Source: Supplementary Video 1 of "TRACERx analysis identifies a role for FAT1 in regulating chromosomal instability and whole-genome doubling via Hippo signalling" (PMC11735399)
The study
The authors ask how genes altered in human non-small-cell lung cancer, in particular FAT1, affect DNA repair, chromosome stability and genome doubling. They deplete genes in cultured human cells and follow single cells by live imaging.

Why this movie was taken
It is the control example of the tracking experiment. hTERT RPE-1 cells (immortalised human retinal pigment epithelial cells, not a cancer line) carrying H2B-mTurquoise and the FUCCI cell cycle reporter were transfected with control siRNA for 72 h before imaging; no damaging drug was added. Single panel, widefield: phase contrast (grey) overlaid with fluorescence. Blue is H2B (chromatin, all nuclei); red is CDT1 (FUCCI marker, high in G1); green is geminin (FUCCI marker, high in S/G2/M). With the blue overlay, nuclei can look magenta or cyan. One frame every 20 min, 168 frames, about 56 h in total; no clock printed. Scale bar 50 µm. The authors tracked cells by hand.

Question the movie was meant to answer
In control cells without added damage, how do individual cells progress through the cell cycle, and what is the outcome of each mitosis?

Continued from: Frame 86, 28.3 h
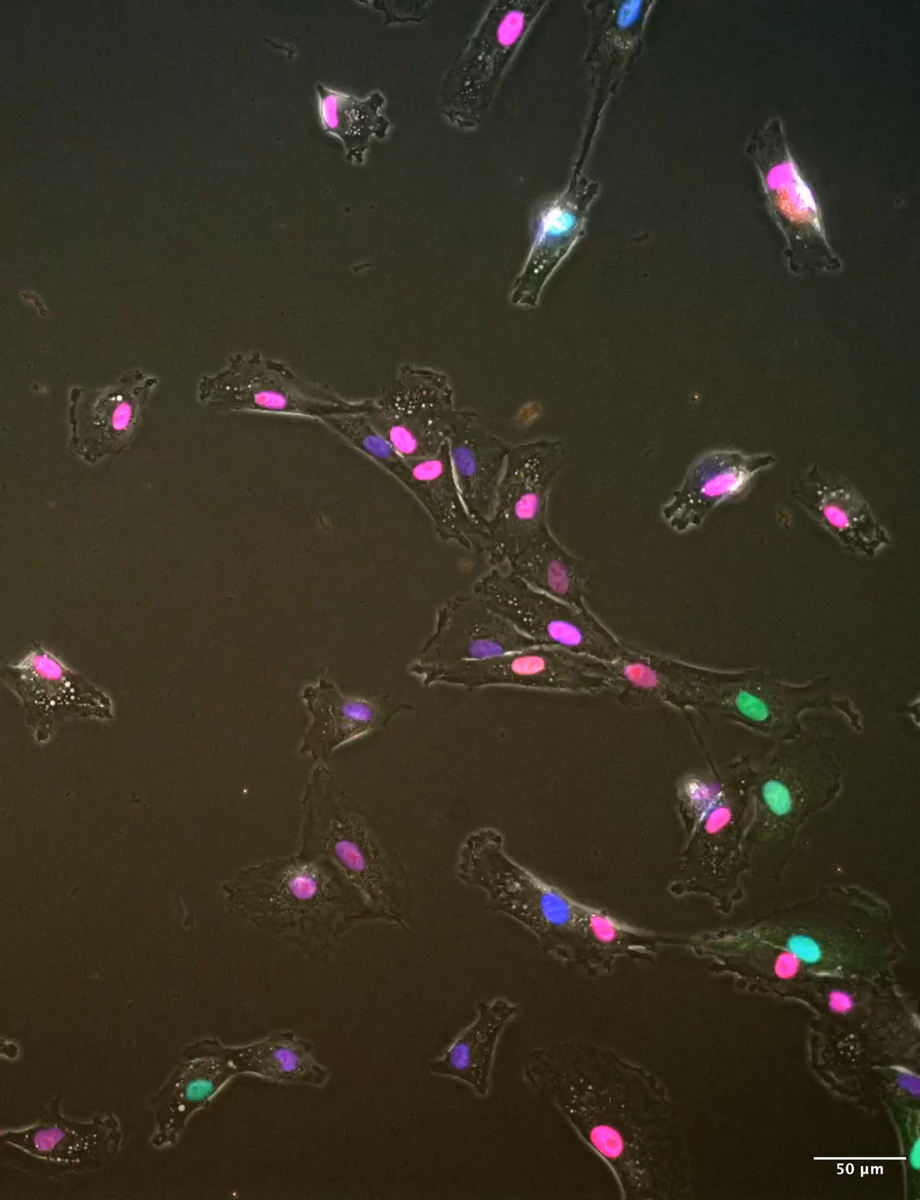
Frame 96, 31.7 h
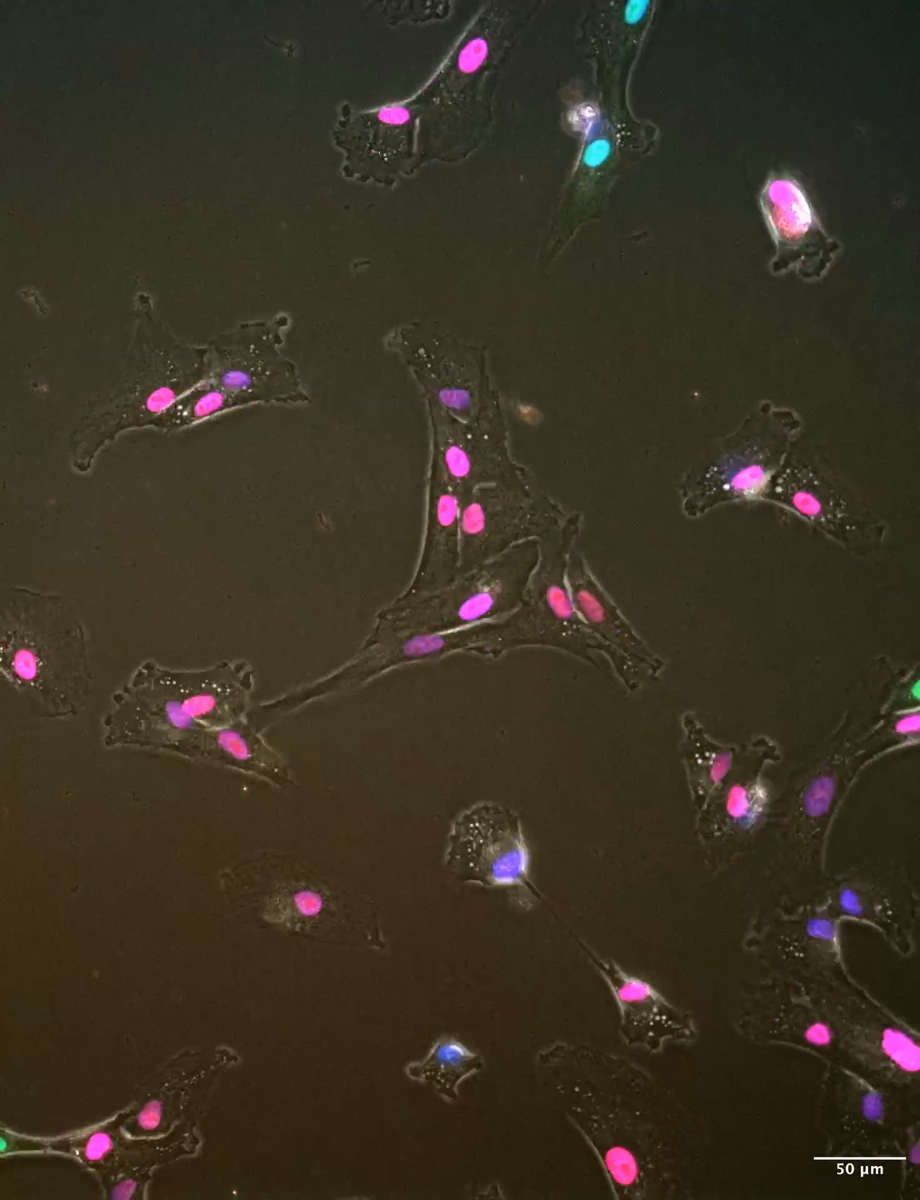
Two neighbouring geminin-positive cells leave G2 by different routes. One, in S/G2 for at least 17 h, stays flat with a single nucleus while its geminin fades from about 28 h and is gone by 30.3 h, when weak CDT1 is already showing. The loss takes over two hours without rounding or division, another mitosis skip like those of the first hours. In other work, p53-p21 signalling after DNA damage in G2 drives RPE-1 cells into a G1-like, tetraploid state (PMC12316910); the cause in this undamaged control is only a guess. Re-entering S phase would make it genome-doubled and cycling.

The other cell rounds with geminin throughout it at 30.7 h, then by 31.0 h has two chromatin masses and almost no geminin. This abrupt loss fits APC/C activity at anaphase; its daughters are spreading by 31.7 h, with CDT1 yet to return.

Near the upper edge, two cells build up geminin, one beside a corpse-like body. A small isolated cell, a daughter of the 26.3 h division, loses weak CDT1 at about 31 h, so its G1 lasted under 5 h.

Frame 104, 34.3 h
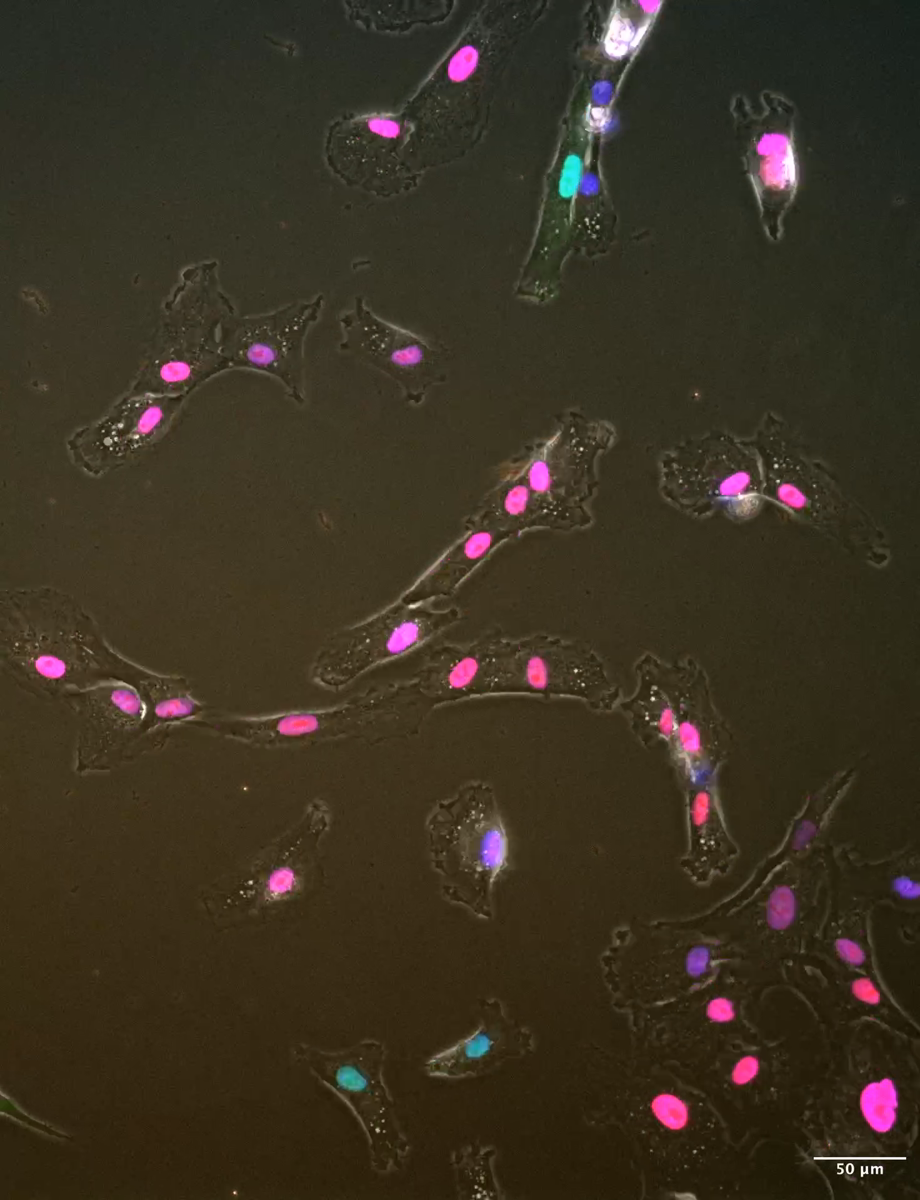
One cell near the upper edge divides while its geminin-positive neighbour stays in S/G2. It rounds beside the corpse-like body by 33.0 h with geminin throughout, is already cleaving into two lobes at 33.3 h, and by 33.7 h has left two geminin-free nuclei. The neighbour stays flat and strongly geminin-positive, so again contact does not synchronise mitosis. The brief rounding and prompt separation suggest the spindle checkpoint was satisfied without a long delay.

S-phase entry continues. The small isolated cell that lost CDT1 earlier now builds up geminin, confirming its commitment. A cell at the lower left loses CDT1 between 32.7 and 33.0 h, and its geminin is clear by 34.3 h.

Elsewhere G1 matures: one daughter of the 31.0 h mitosis regains weak CDT1, as do several dimmer cells along the chains. The large single nucleus of the mitosis-skipping cell also gains CDT1 without geminin returning. It therefore remains G1-like, with no sign yet of re-entering S phase. At the lower right edge stands a far larger, lobed CDT1-positive nucleus, about 2.5 times the usual area and possibly polyploid.

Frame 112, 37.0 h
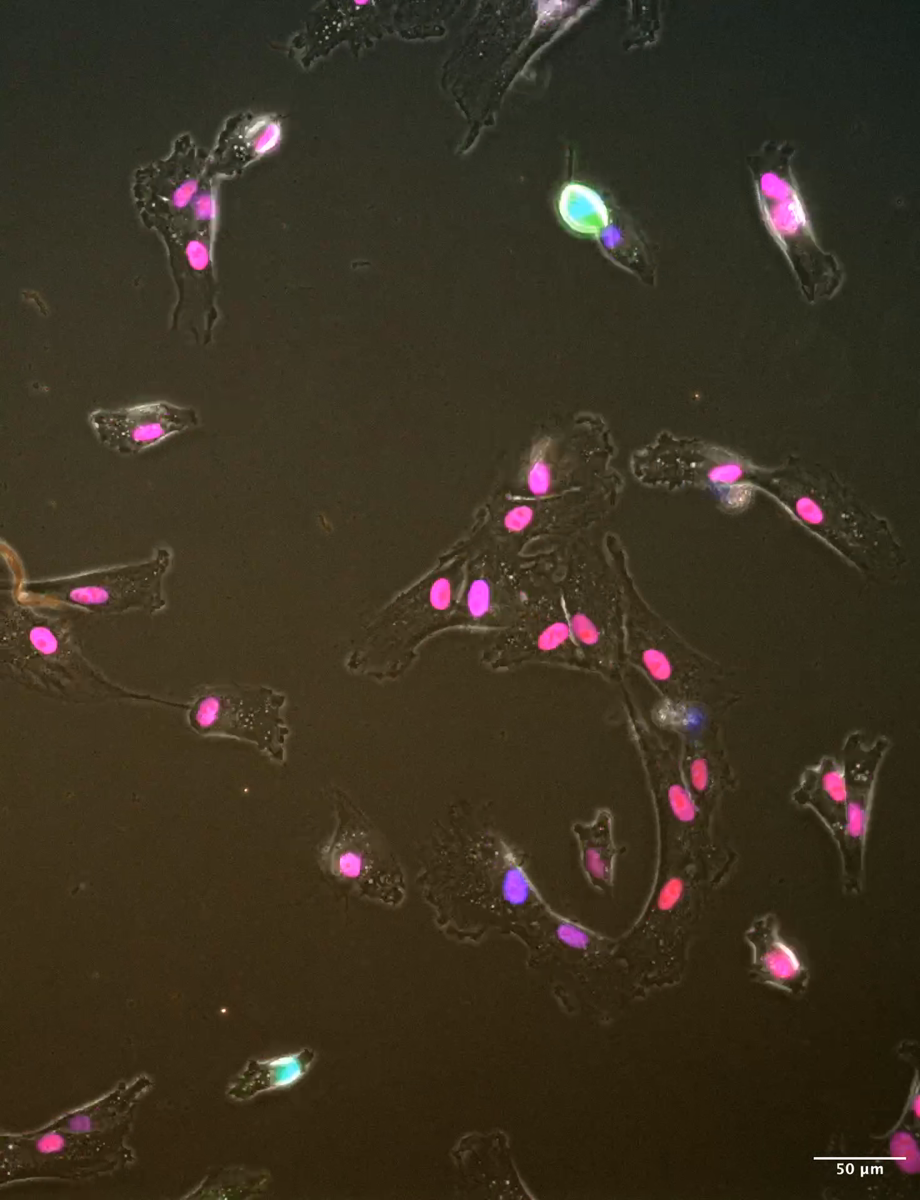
The S/G2 cell left behind at the earlier upper-edge division now enters mitosis itself. It stays flat with geminin concentrated in its nucleus through 36.7 h, then rounds by 37.0 h as geminin fills the cell, consistent with nuclear envelope breakdown. It trails the other mitosis by over three hours; the H2B-positive daughter of that division at its side still carries only faint CDT1. Whether the new mitosis yields two daughters is still open.

Most other cells remain in G1, with no clear new S-phase entry. Two weakly CDT1-positive cells join and link with the chain while a small one crawls free, so these motile cells exchange contacts without an evident cell cycle change. Contraction again misleads: a CDT1-positive cell shrinks after detaching, and a small geminin-positive cell contracts with its nuclear signal intact, so neither looks mitotic.

The mitosis-skipping cell of 30 h shows no geminin before it leaves at the edge. The cell-in-cell candidate near the upper edge still carries two CDT1-positive nuclei, with no sign of S phase in either.

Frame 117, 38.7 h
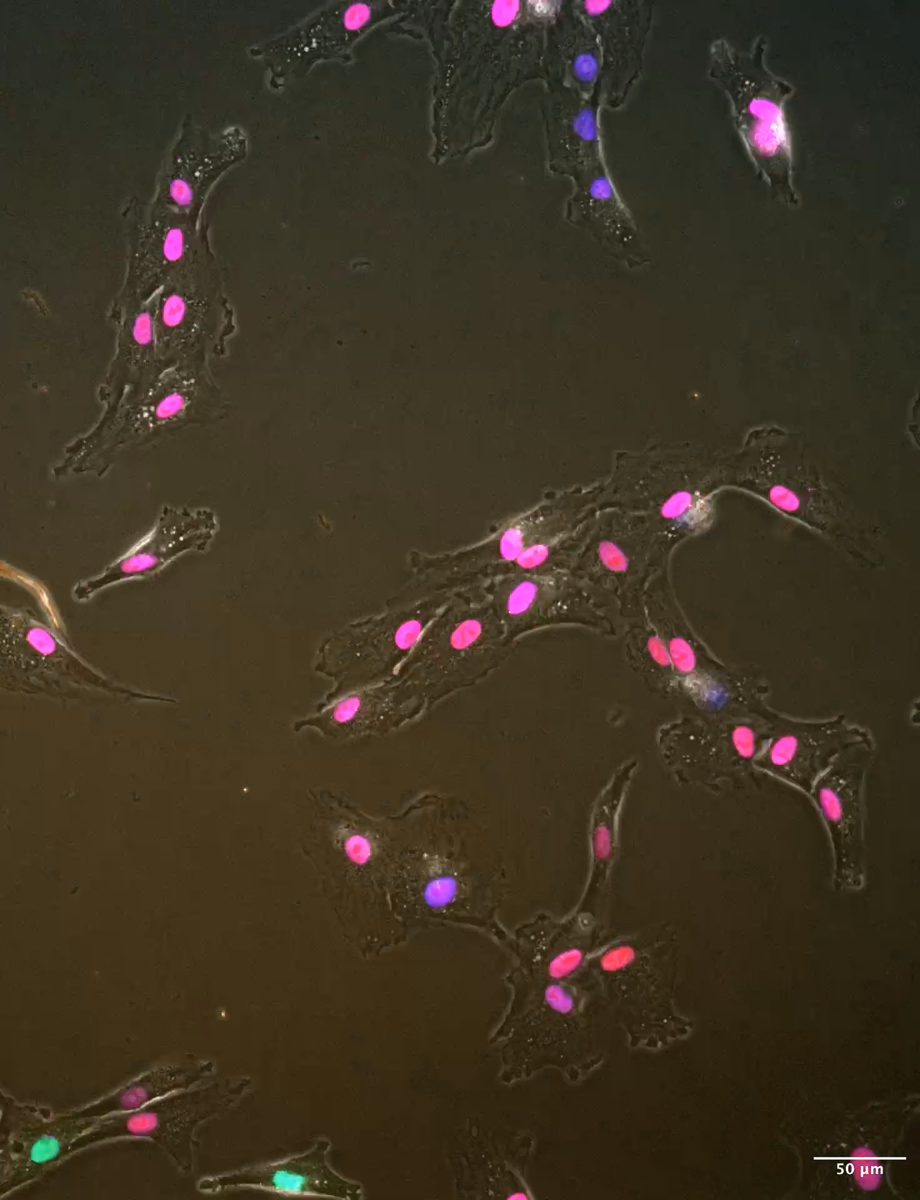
The late-dividing S/G2 cell completes mitosis: geminin fills it at 37.0 h, and by 37.3 h it has become two rounded bodies with little geminin left. That speed fits APC/C destroying geminin once the checkpoint is satisfied. By 38.3 h the daughters have flattened in a line with the H2B-positive cell that was beside their mother, a daughter of the earlier upper-edge division. All three carry only faint CDT1, the lowest nucleus slightly more than the others. If that one is the older daughter, its reporter is still weak five hours after birth, so low CDT1 marks early G1 here rather than S-phase entry.

Both contractions were indeed non-mitotic. The small geminin-positive cell respreads undivided and joins neighbours at the lower left, while the shrunken CDT1-positive cell elongates and attaches to a nearby pair.

Most cells stay in G1, with no clear new S-phase entry, even as the long chain breaks and regroups, so contact changes alone do not visibly trigger commitment. The cell-in-cell candidate travels as one unit with both nuclei CDT1-positive.

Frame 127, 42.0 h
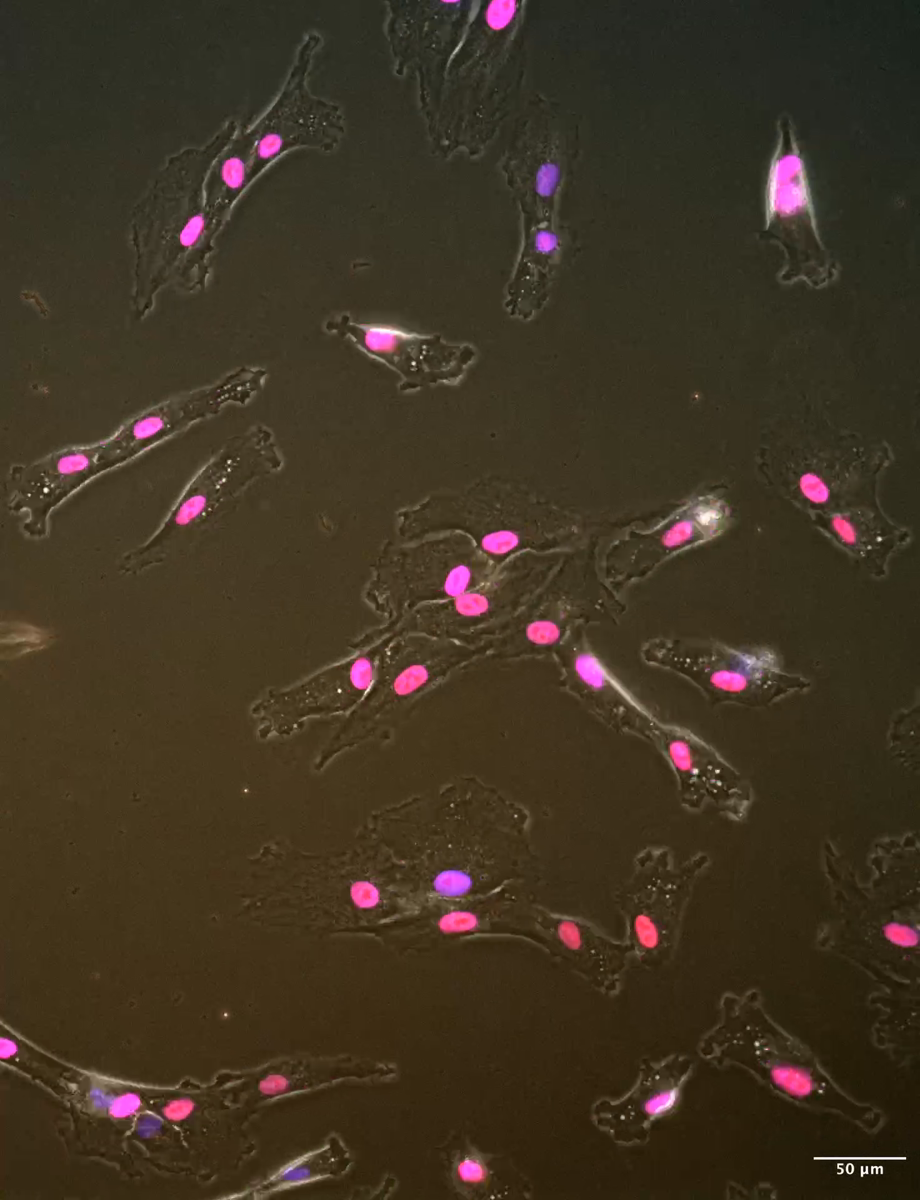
The last two geminin-positive cells in view, both near the lower left, now leave G2 through mitosis. The isolated one, which lost CDT1 near 33.0 h, is still flat with nuclear geminin at 40.3 h, has rounded by 41.0 h and forms two rounded bodies by 41.3 h. The other, the cell whose earlier contraction was a false alarm, rounds by 41.3 h; by 42.0 h two H2B-positive, geminin-free masses lie either side of a CDT1-positive neighbour. It was born at 26.3 h and lost CDT1 near 31 h, so its whole cycle took about 15 h. Both mitoses are brief, again arguing against a prolonged checkpoint delay.

No geminin-positive nucleus remains in view, so the visible cells are essentially all G1-like, with CDT1 still low in the newest. S-phase entry has not replaced those that divided. Longer G1, perhaps from falling growth signals or imaging stress, is possible, but cells crossing the field edge also change the sample.

The cell-in-cell candidate rounds at 40.7 h and respreads undivided with both nuclei CDT1-positive. A corpse-bearing G1 cell likewise rounds, detaches and respreads.

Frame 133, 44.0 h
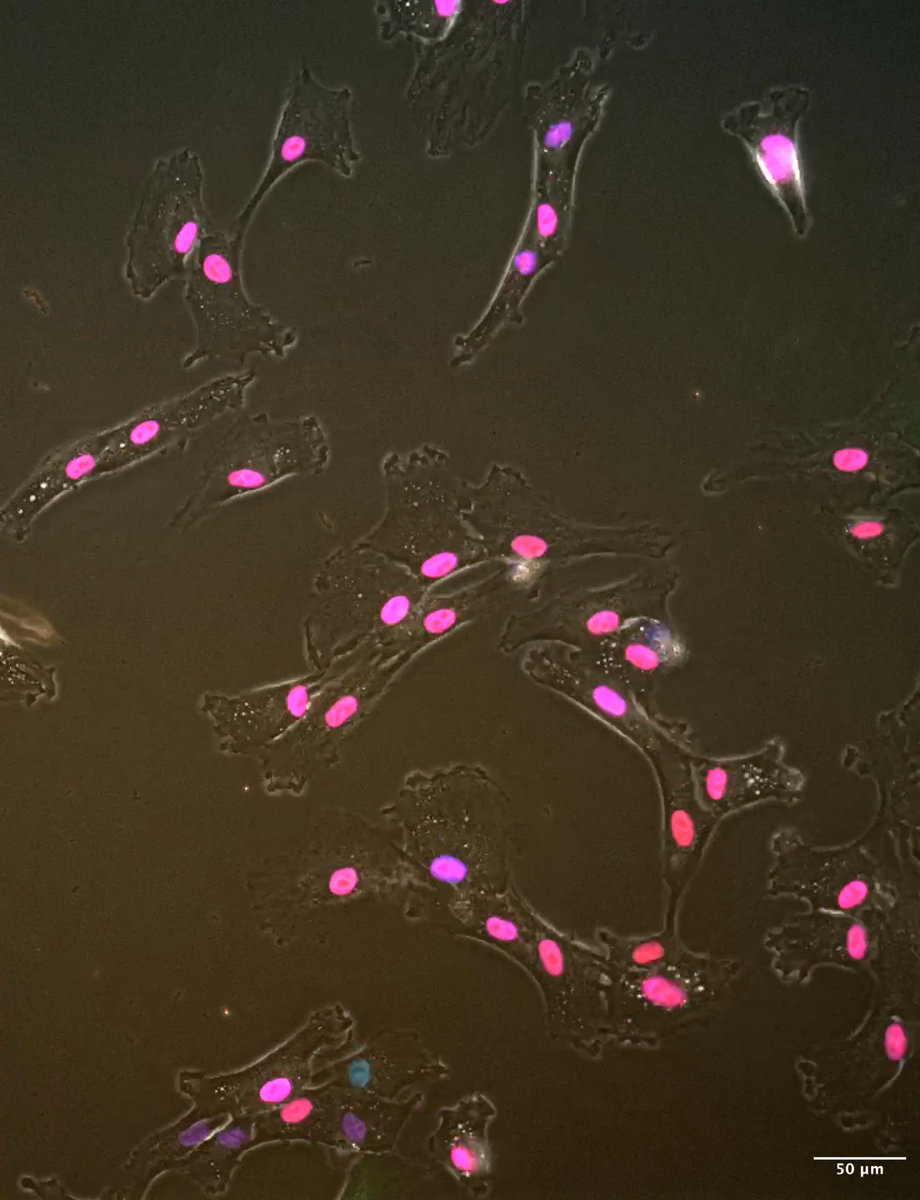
S-phase entry resumes at the lower left, ending the all-G1-like interval. One G1 cell in the cluster, dimmer in CDT1 than its neighbours, holds a steady signal to 43.3 h and has lost it by 43.7 h; its nucleus now carries the first weak geminin. The drop within one 20-minute step, followed by slow geminin accumulation, fits CDT1 proteolysis at the onset of replication. Its two strongly CDT1-positive neighbours stay in G1. Diffuse geminin also appears in cells at the lower and right edges, so cycling cells are probably moving in from outside; their stage is unclear.

The last division in this cluster is confirmed: its two daughters flatten side by side with very low CDT1. The two remaining cells of the line from the upper-edge mitoses regain CDT1 only slowly as a G1 cell joins and moves between their nuclei, so full reporter recovery takes more than six hours.

A small CDT1-positive cell rounds, respreads and joins the central chain undivided, another non-mitotic contraction.

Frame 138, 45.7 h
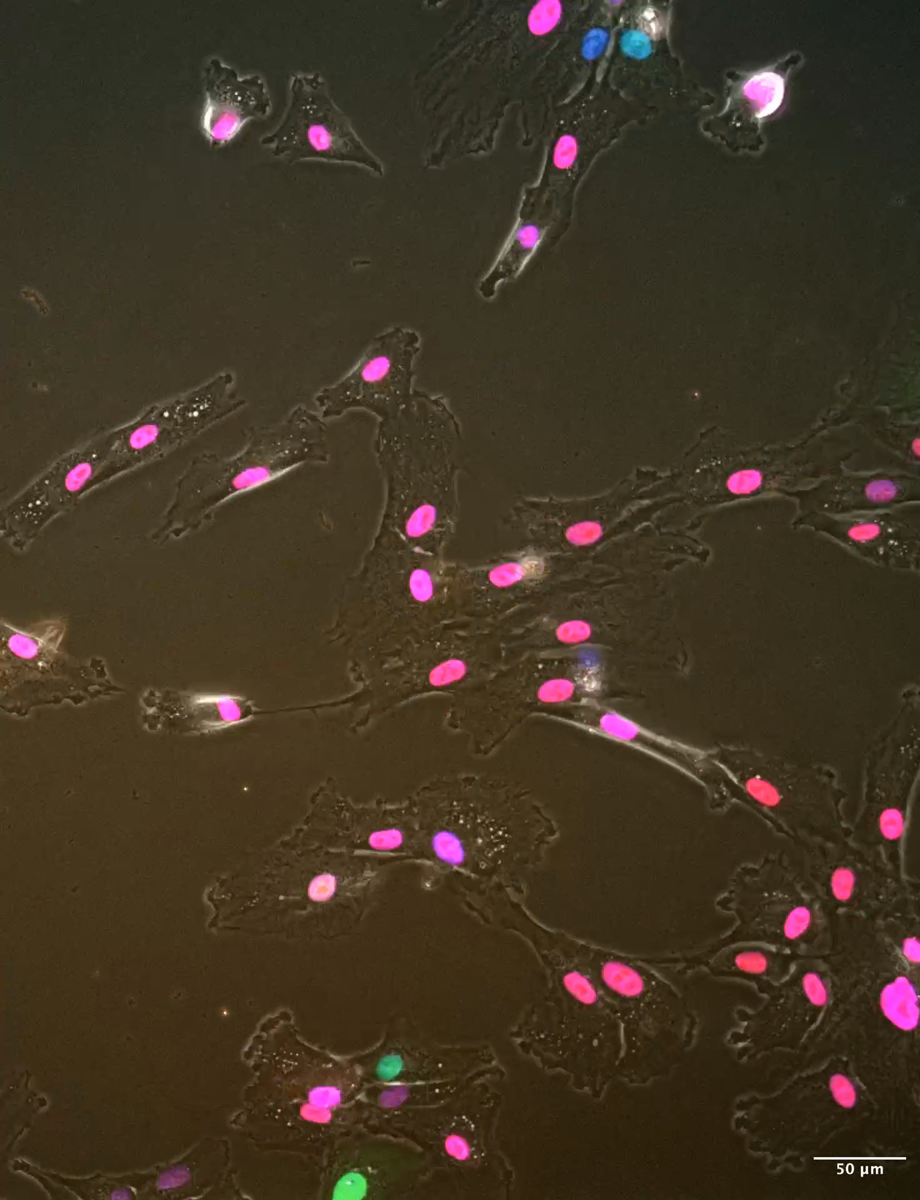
S-phase entry continues one cell at a time. In the lower-left cluster, the cell that had just lost CDT1 now has clearly stronger nuclear geminin, confirming commitment, while its strongly CDT1-positive neighbours stay in G1. At the upper edge, the uppermost nucleus of the line around the upper-edge daughters falls from moderate CDT1 to H2B alone between 45.0 and 45.7 h. It is probably a daughter of the 37.3 h mitosis, which would make its G1 about 8 h, while the lowest cell, probably three hours older, keeps CDT1. Even closely related cells commit separately. Two geminin-positive cells come in, one beside that uppermost nucleus and a brighter S/G2 cell at the lower edge. I see no mitosis.

A strikingly large, lobed CDT1-positive nucleus appears again at the right edge, about 2.4 times the usual area and matching the one seen there at 31-35 h. It may be polyploid from an earlier failed or skipped division, although overlapping nuclei could look similar.

Elsewhere, G1 cells break contacts and link up again without changing reporter state. One rounds, respreads and joins the central group undivided.

